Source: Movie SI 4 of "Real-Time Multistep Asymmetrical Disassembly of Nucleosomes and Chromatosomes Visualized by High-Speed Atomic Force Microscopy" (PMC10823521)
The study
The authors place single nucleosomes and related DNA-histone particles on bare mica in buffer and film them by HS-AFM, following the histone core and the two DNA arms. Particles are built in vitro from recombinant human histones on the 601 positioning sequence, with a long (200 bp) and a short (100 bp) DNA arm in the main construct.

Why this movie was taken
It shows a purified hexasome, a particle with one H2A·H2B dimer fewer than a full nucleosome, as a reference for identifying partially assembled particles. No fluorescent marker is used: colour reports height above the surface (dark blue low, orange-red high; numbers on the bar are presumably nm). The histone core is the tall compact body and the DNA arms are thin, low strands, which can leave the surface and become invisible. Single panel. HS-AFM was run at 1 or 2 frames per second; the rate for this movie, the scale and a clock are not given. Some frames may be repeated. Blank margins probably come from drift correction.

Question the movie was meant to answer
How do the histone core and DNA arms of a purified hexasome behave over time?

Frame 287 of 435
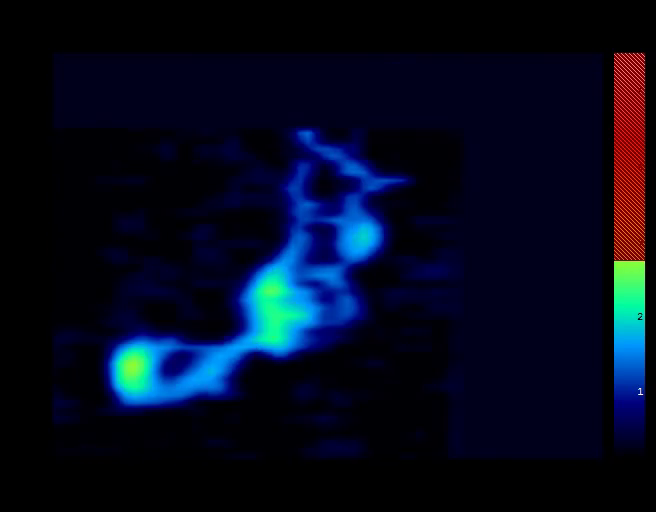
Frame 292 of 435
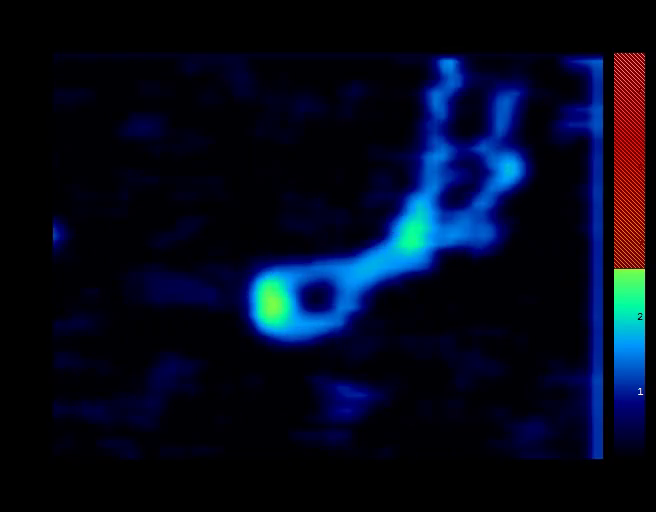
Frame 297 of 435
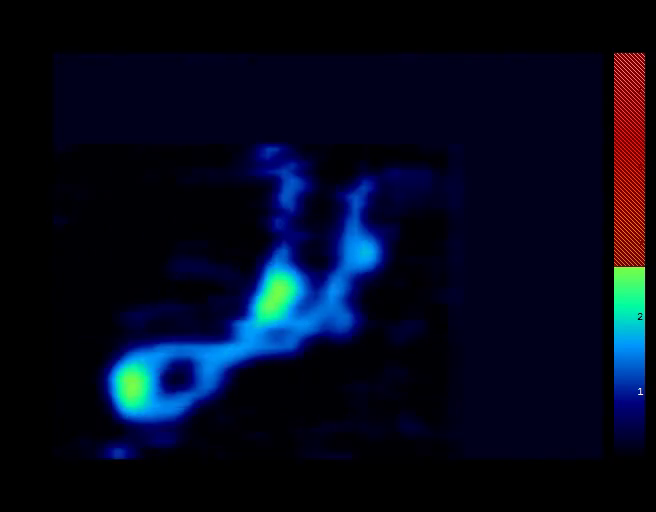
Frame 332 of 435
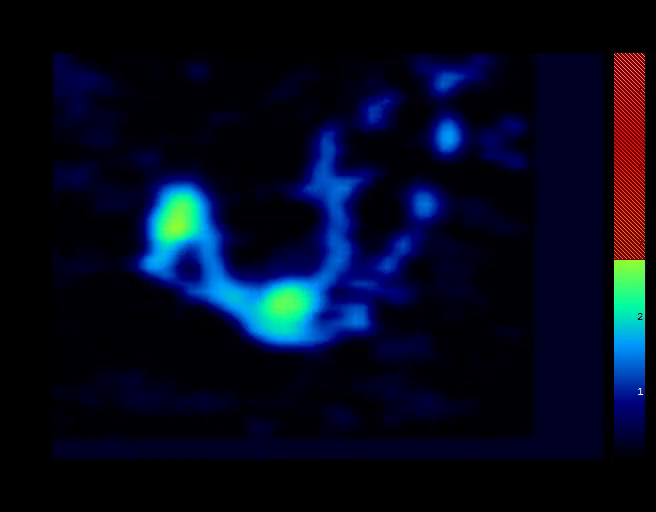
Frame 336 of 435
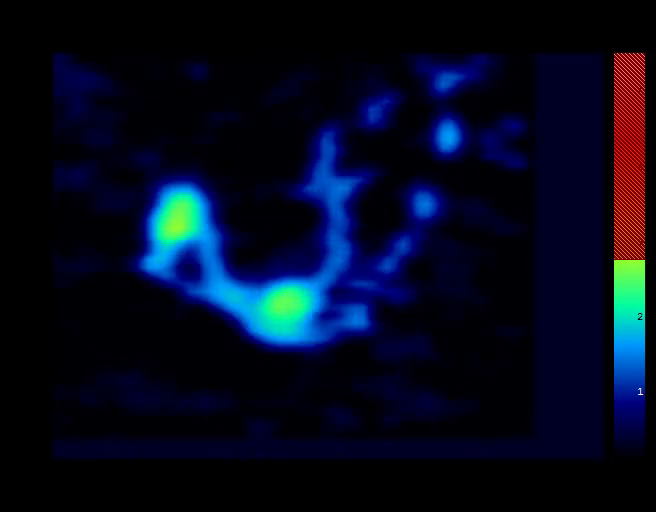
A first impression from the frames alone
The core shrinks further as the second body appears, leaving two DNA-linked bodies of similar height. Seen: the core's tall region falls to roughly half its area as the body moves onto the fork. The movie ends with core and body both about 2.5-2.7 nm high, joined by DNA, with a steady separation in most scans after frame 302. Inference: histones may have moved from the core to the fork along the DNA, either a dimer transfer or a split of the tetramer into two smaller units. The alternative is capture of an outside histone while the core separately loses DNA. Transfer would mean that an apparent dimer loss can be a redistribution on the same DNA. The separate spot beforehand favours outside arrival, so this is open.

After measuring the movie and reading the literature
Histone core halves as second body joins DNA
In one partly disassembled particle, the histone core loses about as much tall material as a new body on the same DNA holds; the paper already describes this event as a released histone dimer rebinding, and whether the body came from the core is likely but untested.

Whether the second body came from the core cannot be proved from height images: labelled or crosslinked histones would be needed, and the timing is partly against it. What is seen is one particle in which a histone core halves while a body of like size settles where the DNA arms cross. The movie has 87 true scans at 2 per second, each repeated about five times.

The core's tall region fell from about 82 to 42 nm². Volume above DNA height fell from 92 to 48 nm³ while the body held 48 nm³, so the sum was unchanged within scatter. This balance holds at two of five cut-offs, with a surplus at the lowest and deficits at the two highest. It fits movement from core to body but does not prove conservation. Both bodies remain to the last frame, about 28 nm apart.

The order of events is untidy. A faint spot appears 22 nm from the core, sits about 14.5 nm away for two scans, then is gone as the body appears on the DNA. If the spot were an ejected piece, the core should already be smaller. It is marginally so, then looks intact at frame 262 beside a full-sized body, and is stably smaller only from frame 282. Outside capture is therefore open. Gain shared between core and body makes single scans weak evidence either way.

Of four other movies opened, two show a lasting second body. In SI 3 a core of 90-116 nm³ becomes two linked bodies of 57 and 61 within two scans, with no free spot seen; but tall volume there later falls from 194 to 142, so material is not conserved afterwards. In SI 7 a second body sits at a similar fork and later moves onto an arm, judged by eye and with H1 present. SI 2 and SI 5 show none in the frames sampled.

My best reading, about 55%, is that one histone unit left this core and stayed on its DNA; outside capture with separate loss is about 30%. Which histones moved, and what drove it, is untested.

The paper already has this event: Fig. 2A frames 7-9, the core's fall in Fig. 2B, and the statement that a dimer that left the core can rebind DNA before gliding away. The SI page with further excerpts of this particle (Fig. SI 5A) was read as caption only. What remains is a rough balance, the body's persistence, and a caution about timing: a small refinement, not a new finding.

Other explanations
1. Capture of an outside histone, with separate loss from the core (about 0.3). For: the inward spot track (3 scans), free spots on mica in SI 2, the near-intact core at f262 and f267, a summed volume briefly raised by a body's worth, and a 22% surplus at the 1.3 nm cut-off. Against: it needs a near-equal core loss within about 2 s, after 24 scans (f132-f247) that ranged from 69 to 122 nm³ with no clear trend over the last 20 (p=0.31); f262 looks smeared and f277 is a high-gain scan; SI 3 shows no arrival.
2. The core's fall is DNA unwrapping with no histone lost (about 0.1), combined with capture. For: the hole beside the core opens. Against: the hole was visible from about f132 without this fall. DNA length was not measured, so this is not excluded.
3. The body is a DNA crossing or fold (about 0.05). Against: compact peak of 2.2-2.8 nm where the fork was about 1.8 nm before.
4. Display or gain artefact. Gain is shared (core-body rho 0.46; core-DNA height rho 0.69), so single scans mislead, but the lasting step remains after gain correction (z=-3.0 to -4.6 from f282 to f302). The colour map is fixed. Tip force may still catalyse the event.

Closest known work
PMC10823521 (source, opened in parts): the same event and the same reading, dimer leaves, touches the surface, rebinds DNA, core becomes a disome. Left as new: only a rough core-body balance, the body's persistence to the last frame, and timing that does not cleanly fit ejection. PMC10511241 (opened by keyword): HS-AFM tracking of whole nucleosomes; no splitting passages returned. Abstract only: PMC7881002 (HS-AFM, H2A.B dimers may detach and exchange), PMC3268019 (dinucleosomes moving on DNA), PMC3675017 (H3.3-H4 tetramer splitting in cells). Earlier time-lapse AFM reports of nucleosome splitting are recalled from memory only and were not found.

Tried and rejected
Whole-molecule volume (about 1,250-1,830 nm³ per scan) is too noisy to show a gain of about 50 nm³, so it tests nothing. Single-scan timing was not taken as proof either way because gain is shared. Cut-offs of 1.9-2.1 nm showed a deficit; splitting lowers peaks and could explain it, but this was not tested. In SI 3 the later loss of tall volume (194 to 142) goes against conservation. SI 7 was judged by eye, not measured. SI 1, 6, 8 and 9 were not opened. Six literature searches gave no closer paper than the source.

